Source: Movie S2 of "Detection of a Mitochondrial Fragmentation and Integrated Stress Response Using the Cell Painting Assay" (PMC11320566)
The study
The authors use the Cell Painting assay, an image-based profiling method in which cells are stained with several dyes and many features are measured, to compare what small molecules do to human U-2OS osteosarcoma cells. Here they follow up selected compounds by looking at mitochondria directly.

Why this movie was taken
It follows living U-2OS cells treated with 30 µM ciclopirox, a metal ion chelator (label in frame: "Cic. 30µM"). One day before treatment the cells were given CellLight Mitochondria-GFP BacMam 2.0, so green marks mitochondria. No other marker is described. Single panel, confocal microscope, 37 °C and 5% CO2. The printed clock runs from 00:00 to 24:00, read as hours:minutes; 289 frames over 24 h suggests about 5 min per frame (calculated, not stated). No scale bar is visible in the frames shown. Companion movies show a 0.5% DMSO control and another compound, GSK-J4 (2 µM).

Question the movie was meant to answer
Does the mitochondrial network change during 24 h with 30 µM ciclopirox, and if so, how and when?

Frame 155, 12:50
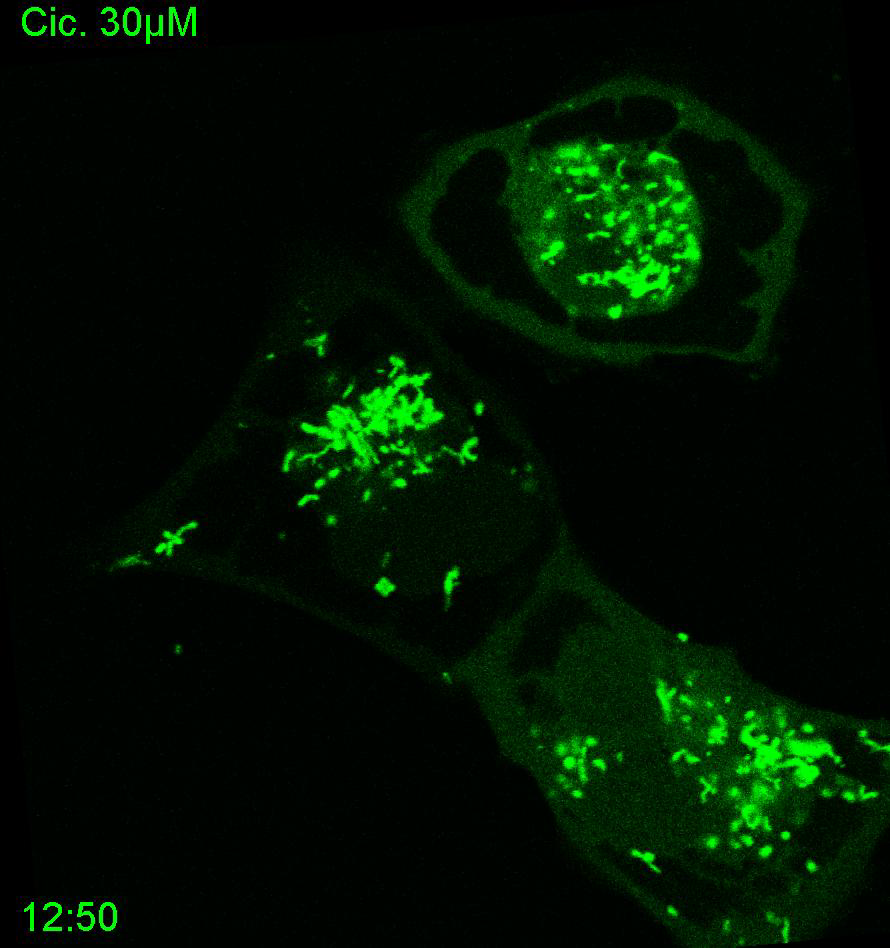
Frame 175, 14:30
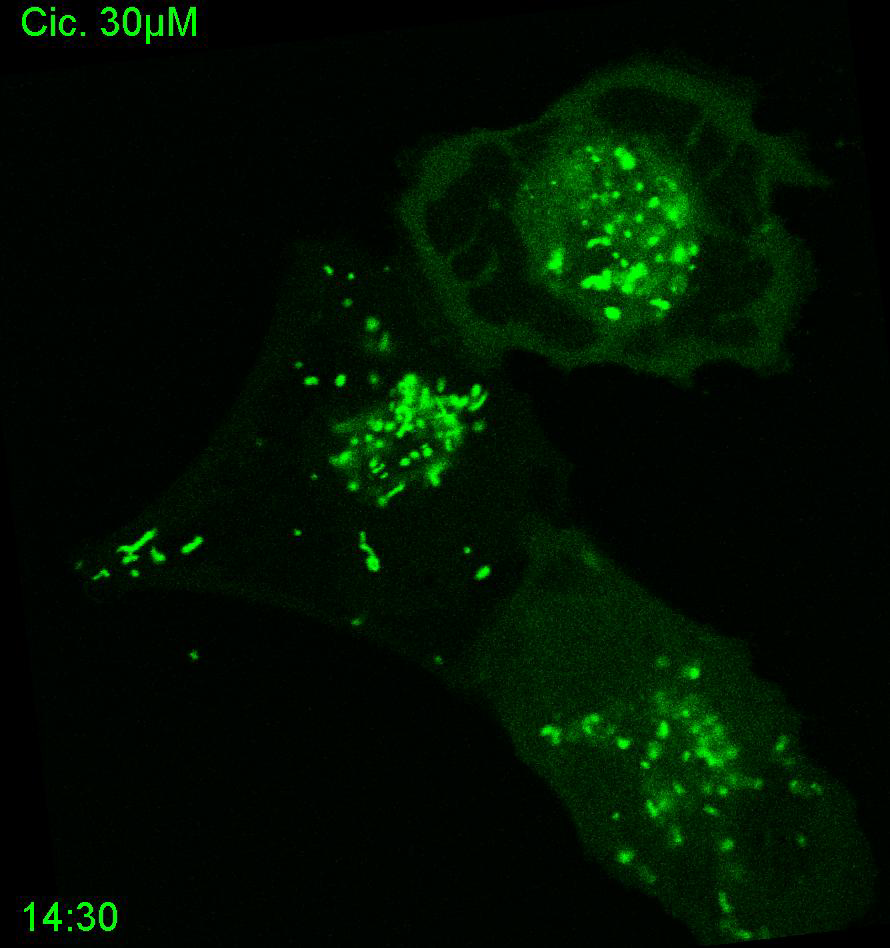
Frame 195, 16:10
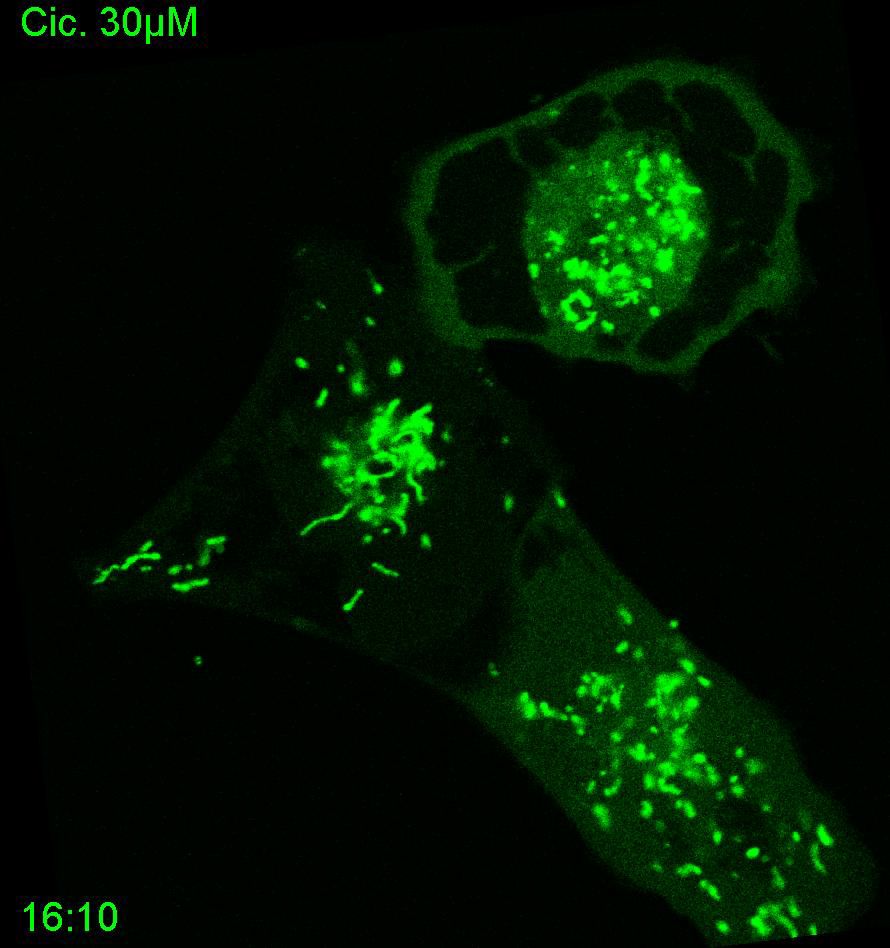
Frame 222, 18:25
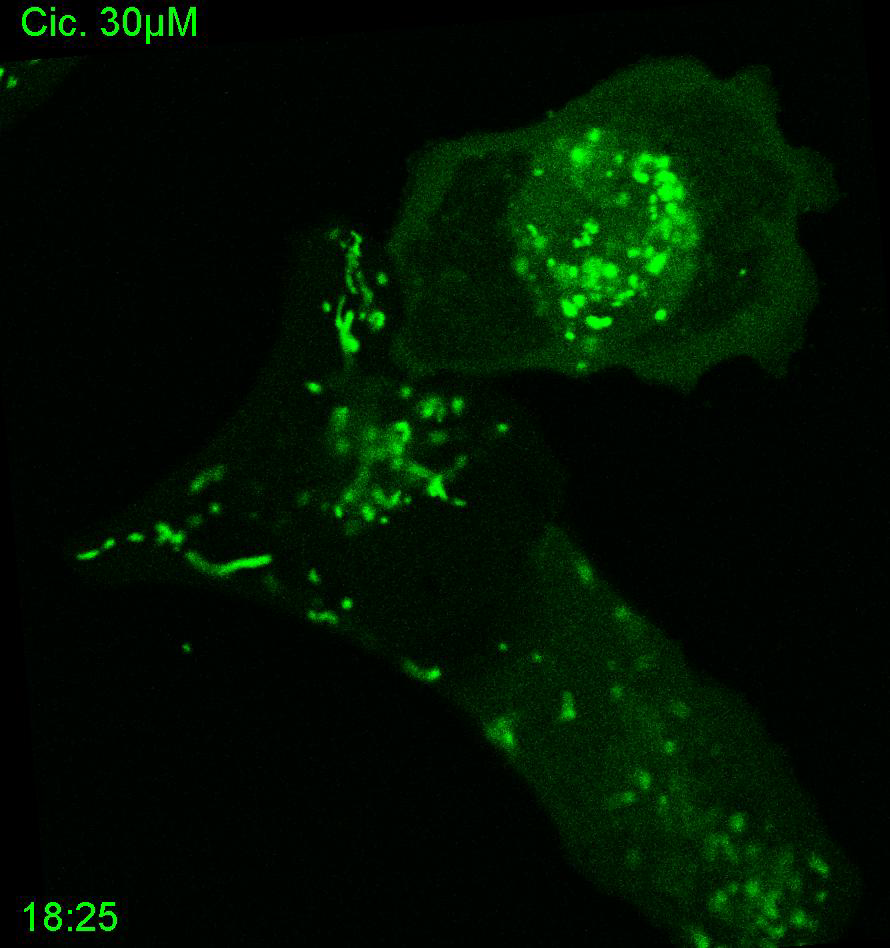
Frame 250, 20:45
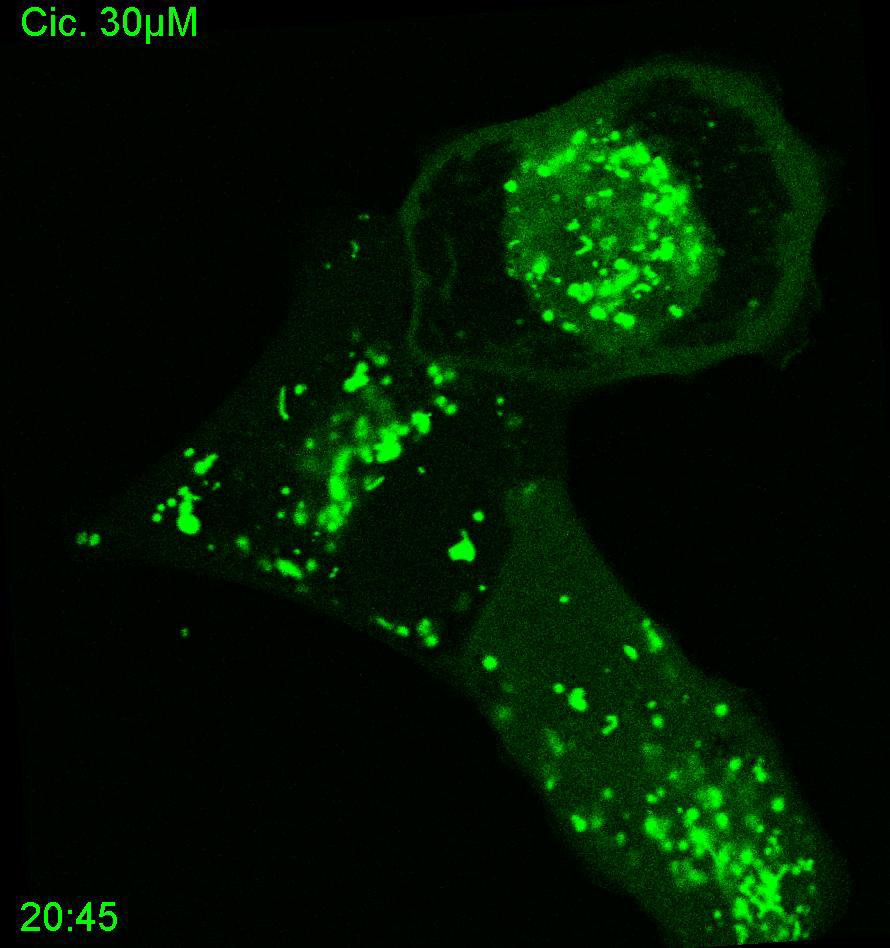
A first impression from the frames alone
Vacuolation and fragmentation come apart: the left cell clears its vacuoles and briefly rebuilds tubules, then fragments again without new large vacuoles. Seen: left-cell tubules lengthen at about 15:20-18:00 while its vacuoles subside, then shorten by 20:45 without comparable vacuoles returning. The lower cell also loses its large vacuoles yet stays mostly fragmented; the upper cell keeps both. Inference: large vacuoles are not needed to maintain fragmentation, so the two may be parallel effects with different recovery. Vacuole loss with drug still present suggests adaptation, drug metabolism or membrane recycling.

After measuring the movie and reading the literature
Cells lose vacuoles while mitochondria stay fragmented
In two of three ciclopirox-treated cells, large clear vacuoles disappear from the imaged plane after about 13 hours while mitochondria stay short; one cell briefly shows longer mitochondria, at least two of which later shorten mainly by drawing in and thickening.

Two limits come first. The movie has one focal plane, so loss of vacuoles from a whole cell cannot be proved. And there are three cells from one field, with no second ciclopirox movie.

Within that plane, two of three cells lose their large vacuoles. The left cell's dark fraction falls from 0.27 at 12-13 h to 0.012 at 22-24 h; the lower cell's falls from 0.13 to about 0.03 or less. The upper cell keeps its vacuole. Focus wanders: the left cell's vacuoles fade in frames where the upper vacuole fills with haze (rho -0.58). Late in the movie, however, the upper vacuole is open while the left cell shows almost none, so real loss in section is the better reading.

One of three cells, the left, shows longer mitochondria for about an hour near 18 h: long-object share rises from 0.31 to 0.46, then falls to 0.10. Surrogate tests give p=0.02-0.06, so this is suggestive. The stated order is wrong: clear vacuoles remain at frames 192-198 and 213-219, so the cell did not clear its vacuoles and then rebuild tubules.

How the tubules shorten again was checked at three sites. Two tubules draw in and thicken, one keeping most of its signal, the other losing about 40%, partly as a bead detaches. The third, a bundle in the upper arm, ends as thick bodies mixed with beads and small pieces. Contraction is therefore a large part, but breakage is not excluded, and contraction was not measured in DMSO.

Are vacuoles and fragmentation separable? For maintenance, probably yes: mitochondria stay mostly short after vacuoles go in two of three cells, though the lower cell's long fraction rises again late, and GSK-J4 cells fragment without vacuoles. For onset the evidence is weaker. Vacuoles appear at about frames 66-99 in all three cells, but only the left cell clearly keeps long tubules beside them. A delayed effect of vacuoles on mitochondria is not excluded.

Why the vacuoles go is untested. The brief lengthening should not be called functional recovery: the paper's Figure 4B shows respiration at 24 h far below control, with no notable membrane-potential loss.

The source paper reports the fragmentation and prints vacuolated cells in Figure 3B without comment. The nearest paper, PMC5883539, already pairs vacuoles with fragmentation under iron chelators and notes later vacuole loss, there in dying cells. What is left is single-cell timing under ciclopirox. Z-stacks of many cells with a vacuole marker, and a Drp1-deficient line, would decide it.

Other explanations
(1) Vacuoles left the section or focus drifted. For: rho -0.58 with haze; single plane. Against: left cell stays empty late while the upper vacuole is open. About 20% for the whole decline; accepted for many frame-to-frame dips. (2) Lengthening is a focus effect or chance. For: p=0.02-0.06, one cell. Against: no link to haze; same tubules followed over frames. About 25%. (3) Ordinary fission produces the second shortening. For: beads and small pieces in the upper-arm bundle, bead detaching from tubule 2. Against: tubule 1. About 50% as a contributor; needs a Drp1-deficient test, which cannot be run here. (4) Vacuoles cause fragmentation. For: vacuoles appear before or during shortening in 3 of 3 cells, so a delayed trigger is possible. Against: fragmentation persists after vacuole loss and occurs without vacuoles under GSK-J4. About 15%; loss later shows only that vacuoles are not needed to maintain it. (5) Light damage: DMSO stays tubular under time lapse; drug plus light remains possible, about 15%.

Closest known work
Nearest: PMC5883539 (passages opened): DFO and Dp44mT give massive ER-derived vacuoles with fragmented mitochondria in breast cancer cells, and vacuoles largely disappear at 72 h. Same: both effects under iron chelation and later vacuole loss. Different: cell swelling and death there, other chelators and cells, no single-cell timing. PMC5762872 (opened): CCCP shortens tubules into spheroids without fission, within 10 min and by depolarisation. PMC6994599 (opened): deferasirox rounds and swells mitochondria without depolarisation, reversible on adding iron; deferoxamine and deferiprone did not. PMC5342458 (opened): transient vacuolization is said to last only while the inducer is present, so loss with drug presumably still present would differ, but drug level is unmeasured here. PMC3981094 and PMC9108618 (opened): no passage on ciclopirox or vacuoles. Left as new: timing in single ciclopirox cells.

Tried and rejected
The first focus reference (extracellular speck) locked onto background; redone. Upper-cell vacuole area was unreliable and dropped, including its correlations with the left cell (detrended -0.13 in a check for 15.3-20.8 h, -0.34 for all frames), which disagree in sign with the covariation expected from shared focus; the fixed-box haze measure was used instead. Left vacuole fraction also showed -0.22 to -0.35 with global sharpness after detrending, opposite to a simple focus account, but sharpness falls as mitochondria round up. Tubule 1 after about frame 235 and tubule 2 before frame 226 were mistracked and are not used. Automatic listing of long objects includes merged cluster pieces after frame 235, so it was not used for counting. Synchronous lengthening in the lower cell was not found. Contraction was not measured in DMSO.

